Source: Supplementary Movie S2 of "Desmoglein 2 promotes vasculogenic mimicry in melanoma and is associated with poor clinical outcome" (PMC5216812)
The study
The authors ask what DSG2, a cadherin-family surface protein, does in melanoma cells. They use a Matrigel tube formation assay, a culture stand-in for vasculogenic mimicry (tumour cells themselves making vessel-like networks), and reduce DSG2 with siRNA.

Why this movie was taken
It is the knockdown member of a pair; Movie S1 shows the same line with control siRNA. CHL-1 human melanoma cells, which normally express high DSG2, were transfected with DSG2 siRNA (which of the siRNAs is not stated), then seeded on growth-factor-reduced Matrigel about 48 h later. Single panel, greyscale, apparently transmitted light; no fluorescent marker is described. Imaging on a CV1000 confocal scanner began within 15 min of seeding. The printed clock runs from 0 to 4 h 55 min; the stated interval is 5 min, but 49 frames over that span average about 6 min. No scale bar. The focal plane is shifted during the movie to follow cells into the Matrigel.

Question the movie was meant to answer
How do individual DSG2-knockdown cells move, change shape and interact with neighbours after seeding, and what arrangement results?

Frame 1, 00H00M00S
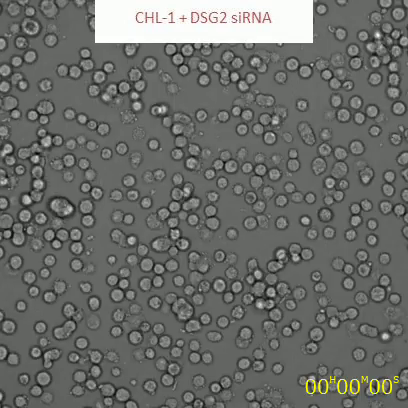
These are human melanoma cells freshly placed on Matrigel, a laminin- and collagen IV-rich basement membrane gel. On such a gel, cells normally grip the matrix through integrins, push out actin-driven protrusions, pull on the gel and on each other with actomyosin, and line up into cords; when tumour cells do this, it stands in for vasculogenic mimicry. Building cords requires two things: motility over the matrix, and contacts that hold once cells meet. DSG2, a calcium-dependent cadherin that CHL-1 cells normally express at high levels, could support the second, or signal to the first. Here siRNA has had about two days to lower it, though the frame cannot show how much protein remains.

At this moment the cells have settled but barely engaged the gel. Nearly all are still spheres, the shape cortical tension gives a detached cell, and they lie scattered singly, in pairs or in short rows and small clumps. This contact probably reflects chance landing or incomplete dissociation rather than adhesion built here. A few cells are oval or have ragged, fringed margins, possibly blebs or first protrusions; some of the paler ones may simply lie at another depth. No network exists yet, so what follows will test whether these cells can spread, move and keep their neighbours.

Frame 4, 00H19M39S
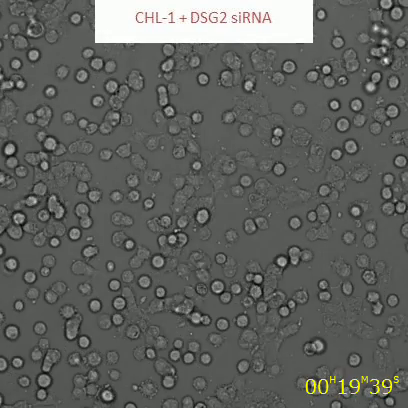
The cells are now gripping the gel and spreading, unevenly across the population. Many have flattened into thin, low-contrast shapes with irregular, fringed or pointed edges, while others remain tight, refractile spheres, perhaps because they landed later or are still weakly attached. Several pale, ragged cells from the start are among the first to flatten, so for these the pallor was probably early spreading more than depth, though focus may still contribute. Spreading within minutes fits integrins binding laminin and driving actin polymerisation at the margin, using machinery already present; the movie does not show those molecules.

Most attached cells flatten roughly where they landed, while some loose, bright ones shift position or roll. Where neighbours touch, they broaden against one another into small patches whose borders are hard to trace. Knockdown has therefore not blocked matrix attachment or initial contact, but whether these are adhesive junctions or mere crowding is unclear. No cords have formed.

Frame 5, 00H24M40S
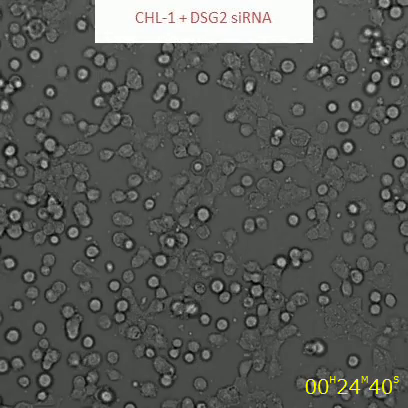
More cells are leaving the rounded state. Several that were spheres or pale discs five minutes ago now have angular, oval or teardrop outlines, as expected if adhesion and actin-driven protrusion are overcoming cortical tension. In the lower-central cluster, two spread cells taper toward one another until their thin ends nearly meet, and a round cell beside them turns angular. This hints at early polarisation, with cells reaching along the matrix or toward neighbours, though touching ends do not show that a junction has formed.

Elsewhere, flattened neighbours widen into patches with somewhat clearer borders. Many refractile spheres remain, and a few shift sideways without spreading, consistent with loose attachment. One bright sphere appears to leave its round partner and settle against a ragged cell nearby, so some early contacts are weak. That cannot be assigned to DSG2 loss, because unspread cells may separate easily anyway. No cords have formed.

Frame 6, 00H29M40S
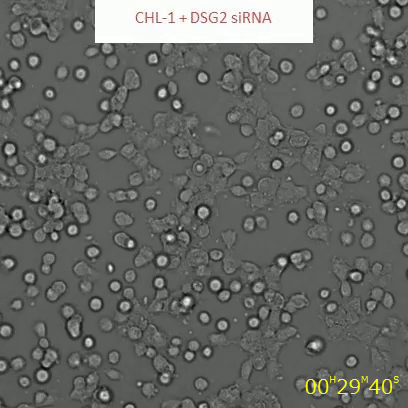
The attached cells are moving from simple spreading to polarised shapes, and some now bridge to neighbours. Left of centre, a rounded cell has become a spindle whose tip reaches an angular neighbour. Just below, two touching round cells have stretched into one short row with a pointed end, and a sphere near the lower left is now a teardrop against the cell beneath it. Protrusion probably became confined to one side while the rest of the cortex contracted, a Rho-family GTPase balance this movie cannot show.

The tapered pair noted earlier has not consolidated: one cell body is rounder, trailing only a thin strand, and its partner is shorter and joined instead by the angular cell beside it. Early contacts are being remodelled. Neighbours can still meet after knockdown, but five minutes of contact says little about junction strength. Many spheres remain unspread, and the rows are too short to call cords.

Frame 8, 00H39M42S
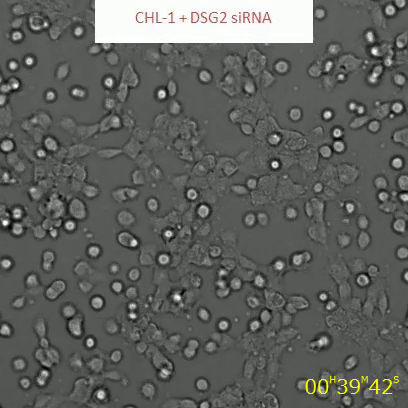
The spread cells keep flattening and elongating, and a few of the round cells now appear to be dividing. In the lower-central group, a bright sphere lengthens and then resolves into two smaller bright bodies within ten minutes; spheres at the upper left and lower left also become compact doublets. That sequence and speed fit anaphase and cytokinesis, although without a chromosome marker a blebbing cell or two close neighbours could look similar. So not every refractile sphere is simply slow to attach, as I implied: some were probably mitotic, and their daughters start in contact without having found each other.

The left-centre spindle has drawn out further and still meets the angular cell, while an oval cell above has become a pointed wedge on a narrowed neighbour. These contacts have lasted ten minutes under shape change, but knockdown does not tell us what holds them. Patches and short bridges remain unconnected, and many spheres have not spread.

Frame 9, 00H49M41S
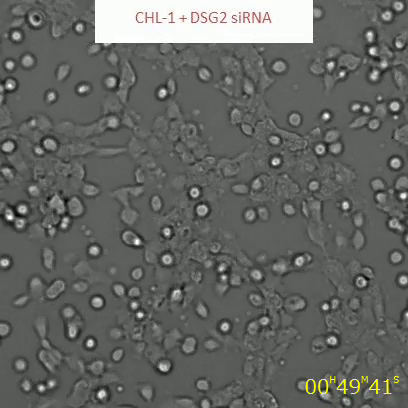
The spread cells are now elongating enough to link small patches, the first hint of larger-scale organisation. The left-centre spindle has thinned into a taut-looking strand between cells on both sides, and the row above it has flattened into a more continuous band. Just below, a compact two-lobed body has opened into a branched shape whose arm meets a formerly separate cell; right of centre, a tapering cell extends a thin tail toward the patch beneath. Protrusion at the ends and actomyosin tension between anchored ends would give these forms, though the movie cannot show force.

Knockdown cells can therefore still make bridges, and some contacts have lasted twenty minutes, but durability is untested. Elsewhere patches broaden and their borders fade, while many spheres persist. Some small bright doublets have moved apart, but another two-lobed body now looks like one elongated cell, so my division reading needs more caution.

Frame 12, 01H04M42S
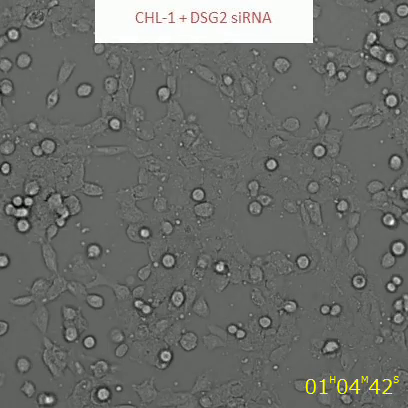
The knockdown cells have joined into a short branched chain, the clearest multicellular arrangement so far. At the lower left, an oval cell becomes a spindle connecting the clump above to a group below; the two-lobed body flattens into that group's angular hub, supporting the single-cell reading. A nearby sphere turns teardrop-shaped against the group, and thin processes continue toward cells on the right. At the upper left, a round cell and an oval one become spindles that meet end to end.

The focal plane shifted midway, so some thin processes may have existed earlier, and some gaps I described may have been focus effects. The chain still holds five minutes later at the new focus. Probably, anchored cells extend protrusions and keep whichever contacts survive contraction, perhaps using adhesion molecules other than DSG2 or residual DSG2. In the centre, cells lie instead as broad, thin sheets, and many remain round. Local linking thus persists after knockdown, but no connected network has formed.

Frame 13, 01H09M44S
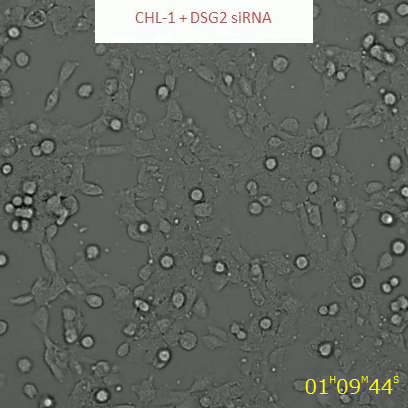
The knockdown cells are still recruiting round neighbours into their patches, while the links already made mostly hold. Right of centre, a ragged, refractile sphere largely loses its bright rounded profile, probably by flattening into the patch beneath it, and near the upper right another opens into an angular cell. An oval cell resting against a sphere at the right becomes a teardrop with one pointed end, so spreading and polarisation continue in late starters. Their timing is probably set by when each cell's adhesions and protrusions overcome cortical tension.

The branched chain at the lower left and the end-to-end spindles above it persist with little change, so these contacts have survived another five minutes, though nothing shows they are bearing load. In the left-hand clump, one sphere is replaced by two smaller bodies side by side, which fits cytokinesis, but blebbing or fragmentation remains possible. The broad sheets have not narrowed into cords.

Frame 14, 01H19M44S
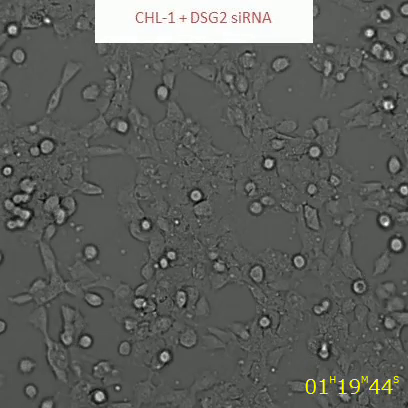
The knockdown cells are still converting round neighbours into spread, polarised ones, and the patches are starting to enclose open spaces. At the right edge, bright touching cells become broader and paler, probably by flattening, though a change in depth could add to this. The teardrop nearby gains a second point beneath a sphere, and at the upper left a sphere turns angular toward its neighbours. In the centre, one sphere is replaced by two small bright bodies, which fits cytokinesis more than a chance meeting but remains unproven.

The lower-left chain and the end-to-end spindles above it have held ten more minutes; the spindles have lengthened without separating, so that contact tolerates shape change. Flattened cells now border the central gaps more continuously, some aligned along curved edges, perhaps through contractile tension at free margins. These borders are mostly broad sheets, so this is a patchy, sheet-like mesh rather than narrow cords.

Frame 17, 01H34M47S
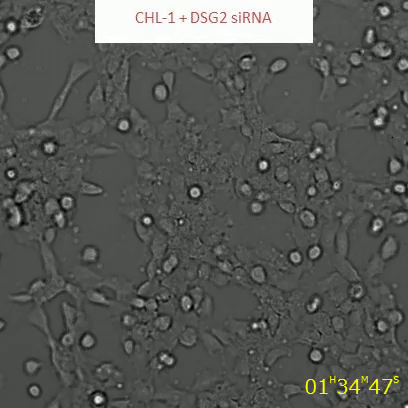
The knockdown cells are now remodelling in both directions: some spread while others, already flat, round up inside the patches. Right of centre, an angular cell becomes a smooth oval within ten minutes, and below it a faint, flattened cell rises into a refractile sphere beside an existing one. Mitotic rounding, in which adhesions loosen and cortical tension rises, is plausible, but non-dividing cells that partly lose their grip also round up by actomyosin contraction (PMC10165398). Nearby and below centre, spheres become tight doublets, which fits cytokinesis or blebbing. The small central pair now forms one oval, two-lobed body, so my division reading there is weaker.

Meanwhile a sphere at the right broadens into an oval, an angular cell at the upper left lengthens into a wedge, and an oval cell stretches along the lower-left chain. The gap right of centre and the smaller one above it each lose about a sixth of their area, probably as cells at their margins spread inward. The end-to-end spindles have drawn into a longer, thinner strand still anchored below. This contact thus survives elongation, probably under tension, but the wider mesh remains mostly broad sheets.

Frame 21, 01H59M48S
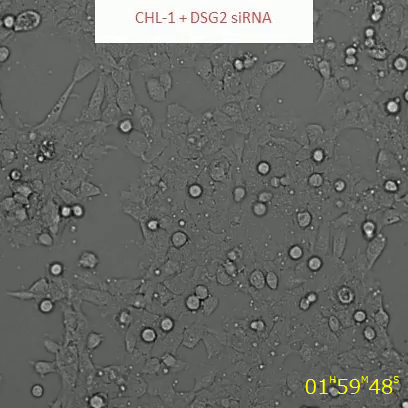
The knockdown cells are now spreading into some gaps while links elsewhere fail. The gap right of centre keeps a third or less of its 01:34 area by 01:59, and the smaller one above it shrinks by over a third. Much of this precedes the final refocus, which reveals thin, polygonal cells closely tiled across the centre. In the lower-left chain, the spindle joining the upper clump to the angular hub gives way to a sphere, leaving that side open by 01:49, and a strand below the hub shortens through a teardrop into a second sphere. Mitotic rounding or contractile retraction could do this; neither cell has visibly divided. These contacts outlasted earlier stretching but not rounding, which by itself does not show a DSG2-dependent weakness. The upper-left spindle stays anchored.

Right of centre, a flat cell that had become a smooth disc lengthens at 01:54 and is two touching bodies by 01:59, the best cytokinesis-like sequence so far. A sphere by the left-hand clump also becomes a pair, whereas two bright doublets at the right become single spheres, so doublets alone are poor evidence of division. In that clump another sphere breaks into a lasting cluster of small bright granules, as a dying cell would.

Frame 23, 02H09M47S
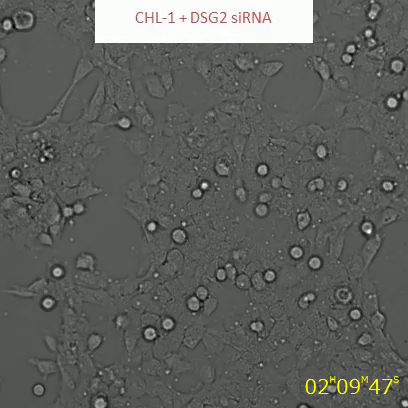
The knockdown cells are probably dividing within the sheet while its free edges are drawn into arcs. Right of centre, a sphere that already showed a faint midline splits into two lobes by 02:04; in the centre, another becomes two touching bodies that separate by 02:09. Following each from a single sphere makes cytokinesis more convincing than doublets alone, though chromosomes are unseen. The pair beside the left-hand clump now pales and turns irregular, as expected if daughters are respreading.

The two rounded cells at the lower-left break have neither divided nor respread, so that link remains open. Elsewhere, the tapered cell at the upper-right gap fans its tail into a broad sheet with a smooth concave margin, and the upper-left spindle's foot merges into a similar arc. Such arcs are typical of contractile edges pinned at adhesions, which is my inference here. Below centre, rounded cells line up in a short row, but the arrangement remains a broad sheet with holes rather than narrow cords.

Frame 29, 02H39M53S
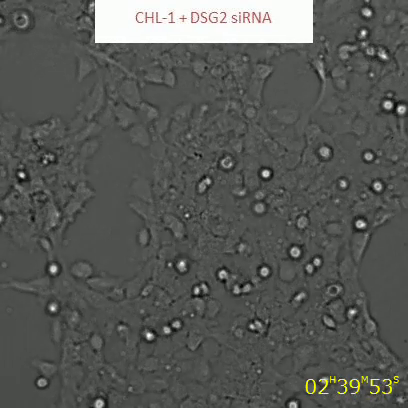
The knockdown sheet is now resolving its gaps in opposite directions. On the right, the gap right of centre is lost under flat cells and the small gap above it closes or nearly closes, its smooth arc shrinking as neighbours spread in. The upper-right gap narrows by about a quarter, yet a new gap at the right edge grows by about half as the sheet's margin draws back. Crawling or a contracting edge could close a gap; cells pulling the margin outward would widen it.

The upper-left spindle, which had bridged its gap for over an hour, lets go at about 02:24 and its body shortens into a triangle, as a strand would if tension outlasted an end attachment. Beside the small closing gap, a flat cell turns teardrop-shaped, then spherical by 02:34.

The pair that split at 01:59 has flattened back into the sheet by 02:19, as respreading daughters would. A pale oval cell below centre becomes a sphere, while the sphere above it yields small paired bodies, then a pale, elongated shape. Two more spheres become pairs, consistent with division. Last note's two examples now look weaker: the right one flattened as a single elongated body, and the central pair closed up again. The lower-left break stays open. Contacts thus form but turn over.

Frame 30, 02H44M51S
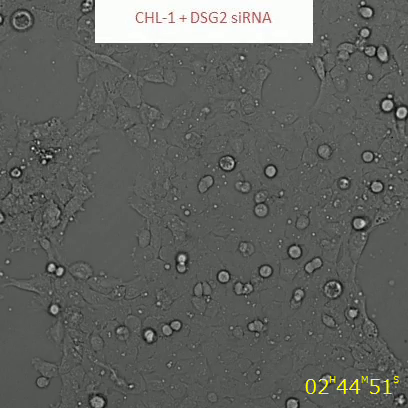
The knockdown cells have kept their sheet-and-hole arrangement, and several rounded cells within it may be dividing. A focus shift makes spheres look larger and margins sharper, so most of the apparent change is not biological. The clearer outlines show that one pair right of centre, which had looked like two separate bodies for over ten minutes, is joined as a dumbbell with a narrow waist: cleavage there is either unfinished or reversing. A pair below centre is pressed together along a flat interface, as new daughters often are. At the lower-left break, the upper sphere is now two touching bodies, so mitotic rounding probably explains that lost link, although chromosomes remain unseen.

A few larger, coarsely granular spheres stand apart from these; they may be stressed, dying or unusually large cells.

The tapered cell at the upper-right gap still has a broad, concave tail, so the thinning I reported in other cells' favour was probably largely focus. Where the small right-hand gap had been, thin, closely tiled cells now lie with only a faint arc left. The larger gaps persist, and no narrow cords have replaced the sheet.

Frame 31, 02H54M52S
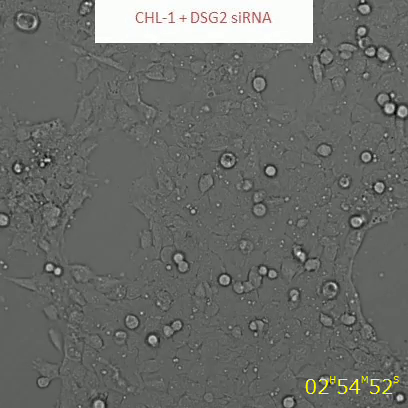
The knockdown cells keep cycling between flat and round inside the sheet, and one division is now fairly convincing. Below centre, a single sphere is replaced by two smaller, bright bodies of similar size, as cytokinesis would give within ten minutes. The flat-interfaced pair nearby has paled and its edges have softened, fitting daughters that respread. The dumbbell right of centre is now one broad, angular body with a pointed process, so either its cleavage furrow has regressed or one lobe slid over the other; the sphere above it has become an elongated, two-lobed body.

At the upper-right gap, the tapering cell on the left margin rounds into a sphere, and the cell opposite looks like a short spindle whose broad tail is hard to see, partly perhaps from focus. Rounding thus probably removes cells from gap edges. Conversely, the lower sphere at the lower-left break appears to flatten into a pale oval, without restoring the link. The large holes and their curved borders persist, with no narrow cords.

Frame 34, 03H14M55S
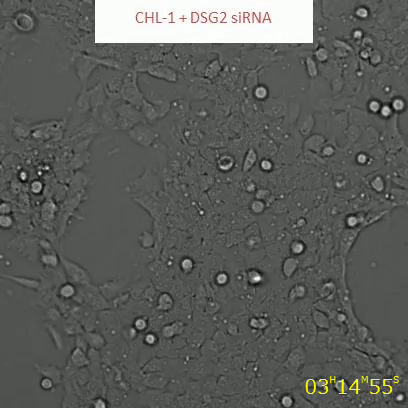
The knockdown cells are still switching between round and spread states, and most bright doublets resolve into single bodies rather than separated daughters. The pair by the left-hand gap and the tangled pair right of centre each become one sphere, and the short row below centre collapses to one bright body. Large blebs retracting, one cell slipping over its partner, a regressing cleavage furrow or one partner flattening could each do this. At the lower-left break the doublet also closes into one pale body, weakening my mitotic explanation for that lost link; a spread cell just below rounds up within five minutes.

Spreading continues too: a sphere near the right edge broadens into a pointed teardrop. A central spindle appears as a nearby teardrop vanishes, but whether they are the same cell is unclear.

The sheet's holes are diverging: the right-hand gap widens by about a sixth behind its smooth arc, while the upper-right gap narrows as its outline softens. Edge retreat and spreading therefore balance locally, without adding up to cords.

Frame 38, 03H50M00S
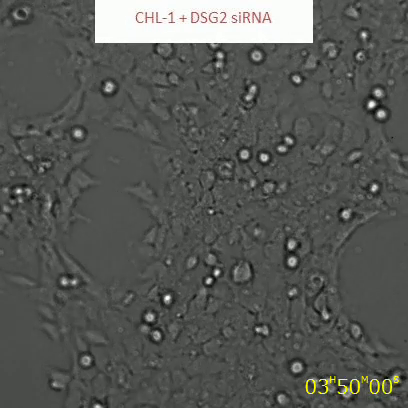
The knockdown cells give more division sequences that can be followed from start to pair. Right of centre, a sphere appears by 03:24, apparently from a flat cell, holds its shape through 03:39 and is two equal bodies by 03:50. The cell that rounded at the lower-left break and a sphere below centre also become pairs after at least 20 minutes. Mitotic rounding followed by actomyosin ring constriction fits this pace, so the last note leaned too far toward reversible contractility. Not all pairs stay apart: the cell that rounded on the upper-right gap's margin is two bodies by 03:24 but a single elongated, two-lobed one by 03:50.

The central spindle is spherical by 03:35 and stays so, while a sphere near the right edge looks two-lobed, then flattens into one spindle. The three touching spheres near the right edge rearrange without separating, so contact persists but can slide.

The upper-right gap all but disappears as the sheet spreads over it, while the right-hand gap grows by roughly an eighth. At the upper-left gap, spread cells border a more continuous curved band, probably under edge tension. Broad sheet still separates the remaining holes.

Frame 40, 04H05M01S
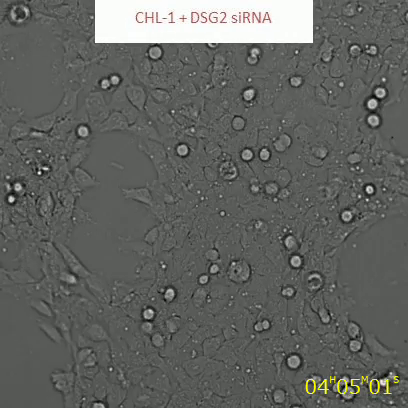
The knockdown cells are completing divisions and respreading, which strengthens the previous note's reading. Right of centre, the pair followed from a single sphere broadens by 03:55 and is two pale, overlapping discs by 04:05, as expected when daughters regain adhesion and cortical tension falls; the focus shift may exaggerate the paling. At the upper left, a cell that was already round at 03:35 becomes two-lobed by 03:55, then two equal bodies. The small pair below centre moves slightly apart. The pair at the lower-left break now resembles one pale, elongated body, so that division is less certain, and the two-lobed body from the upper-right gap's margin is a single sphere.

Other cells enter the round state: one at the right-hand gap's lower edge goes from oval to sphere, and another rounds up near the middle gap. Near the right edge, the three spheres shift from a triangle into a row, the lowest drawing away, so that contact is weak.

Sharper focus shows closely tiled flat cells where the upper-right gap used to be, so it has closed. The other gaps persist, and division and rounding reshuffle the sheet without producing cords.

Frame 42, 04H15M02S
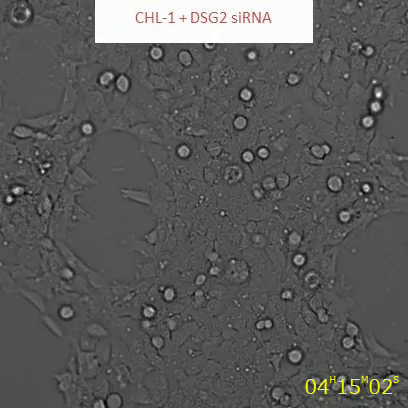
The knockdown cells are rounding up in several parts of the sheet while one earlier pair flattens. On the right, a flat cell becomes a pale disc and then a smooth sphere within ten minutes. Cells at the upper left, near the top and at the bottom edge follow similar flat-to-oval or round paths, as released adhesions and rising cortical tension would produce. Mitotic rounding is a good candidate, but stress or reversible retraction is possible, and none of these cells has divided yet. A bright sphere at the lower left appears within five minutes with no clear precursor, so it may have rolled in.

The two overlapping discs right of centre flatten almost completely, further supporting respreading daughters. But the upper-left pair closes into one body as the newly rounded cell settles beside it, so my division reading there is weaker.

The three spheres near the right edge stay in a loose row, and the gaps persist; rounding changes cell shapes locally without opening the sheet into cords.

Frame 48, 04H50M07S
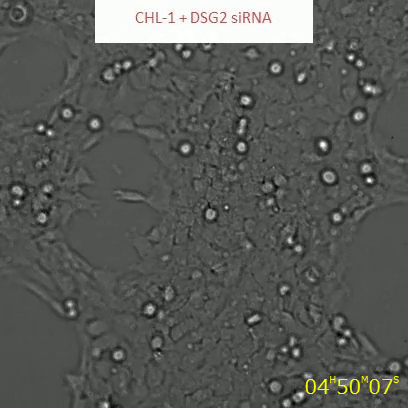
The knockdown cells are now cleaving in several places, so much of the rounding in the last note was probably mitotic. In the upper centre, a sphere is pinched into two lobes by 04:25 and is two bodies by 04:35, the progression expected of a contractile actomyosin ring, though the two touch again as one jointed body by 04:50. The newly rounded cells at the upper left and near the top also give way to pairs, as does the sphere I thought might have rolled in at the lower left, after 35 minutes as a single body.

Not all follow this course: the large sphere on the right remains undivided, the two-lobed body above it becomes one sphere and then an oval, and a sphere near the bottom breaks into several small bodies, perhaps by blebbing or death.

The loose row near the right edge separates further. The lower-left gap widens by about a third as its edge draws back, probably through contraction. Broad sheets still separate the holes, without a cord network.

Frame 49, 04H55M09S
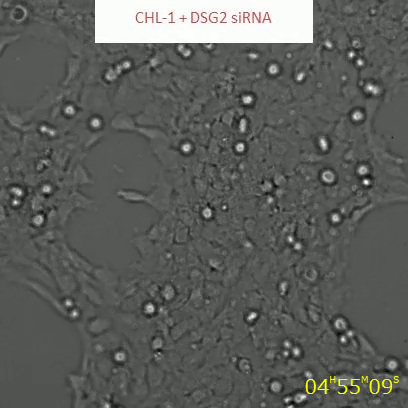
The knockdown cells end the movie still rounding, elongating and respreading inside a sheet that keeps its large holes. On the right, an already oval, bright cell stretches further, which could be anaphase elongation, though no waist is visible. In the upper centre, a pale angular cell condenses into a small bright spindle, and a flat cell right of the lower centre becomes a smooth disc, as rising cortical tension and weakening adhesion would produce. The new pair beside the lower-left gap moves slightly apart, but the pair below the upper-left gap draws together into a dumbbell and the upper-centre pair closes into one rod, so brief separation alone is poor proof of completed division.

The cell projecting into the central gap loses one prong of its forked tip and draws back slightly, so that space stays unbridged. After nearly five hours, knockdown cells can attach, spread, touch and probably divide, yet they form broad sheets rather than narrow cords. Whether DSG2 loss causes this requires the control movie.

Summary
CHL-1 cells on Matrigel probably grip the matrix through integrins, spread by actin-driven protrusion, then pull on matrix and neighbours by actomyosin contraction. None of these molecules is visible. The knockdown cells began as scattered spheres at 00:00, were flattening by 00:19, and became angular or spindle-shaped by 00:24–00:29. Short bridges linked patches by 00:49, and a branched chain existed by 01:04. Spreading then outpaced cord formation: sheets enclosed gaps by 01:19, and closely tiled polygonal cells were clear by 01:59.

The gaps then diverged. The one right of centre filled mostly between 01:34 and 01:59, a smaller one above it by about 02:40–02:45, and the upper-right gap by 04:05, while gaps at the right edge and lower left widened behind smooth arcs. Some links failed, at the lower left by 01:49 and the upper left at about 02:24, as their cells rounded or shortened. Several rounded cells probably divided and respread, most convincingly at 01:34–02:19 and 03:24–04:15, but other pairs closed up again. At 04:55 the population remained a broad sheet with a few large, rounded holes. Focus shifts affected the apparent thickness and sharpness of cells.

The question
Knockdown cells attach, spread, elongate and touch neighbours (00:19–01:04); some links last over an hour, others fail (01:49, 02:24). Most spread cells remodel near where they settled, while looser spheres roll or slide. The result is a broad sheet in which countable gaps fall from about a dozen near 01:10 to about five, and open area stays near 15–20% of the field.

Movie S1 gives the comparison. Control cells join into chains within the first hour, form cords around open spaces by 02:10, and hold an interconnected network from 03:10 to 04:55, with about 44% of the field open around roughly a dozen gaps. At the end the tissue between gaps is about three times as wide in the knockdown. So failure to draw into cords, rather than failure to attach or meet, separates these two fields. One field per condition, starting cell densities that look similar but were not counted, and unmeasured DSG2 limit the causal claim. In the C32 pair (S3, S4) the knockdown also lacks the control's network, but its cells stay in separate clumps and short chains, so sheet spreading is not a general outcome. Thin cells, crowding and refocusing prevent continuous tracking of many individuals.

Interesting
First, in one sheet some gaps close while others widen. In epithelia, gaps close by crawling and by a contracting actin cable; crawling always advances the edge, while a cable can move it forward or back depending on its curvature (PMC4510701). Knockdown cells may crawl forward more than they pull together, leaving a sheet. I am confident of the divergence, not the cause; smooth arcs also edge the control's gaps, so arcs are not specific to knockdown. Myosin inhibition, laser cuts at the edge, and N-cadherin staining in both conditions would test it.

Second, several spheres split into two clear bodies and then become one again (02:04–02:19, 02:29–02:54, 03:24–04:05, 04:35–04:55). Daughters overlapping in depth would look like this, but so would a regressing furrow: some fibroblasts fail to finish division on soft gels (PMC4571092), and Matrigel is soft. Confidence is low. Histone and membrane labels in both conditions would decide it and show whether rounding removes links.

Third, a large ring-like, granular body recurs near the upper left from 00:00 to 04:55, with similar ones at the lower right and, from about 02:04, the upper centre. Vacuolated, dying or cell-engulfing cells are possible; confidence is low, and they may not each be one cell throughout. Membrane and nuclear dyes, a death marker and optical sections would distinguish these.

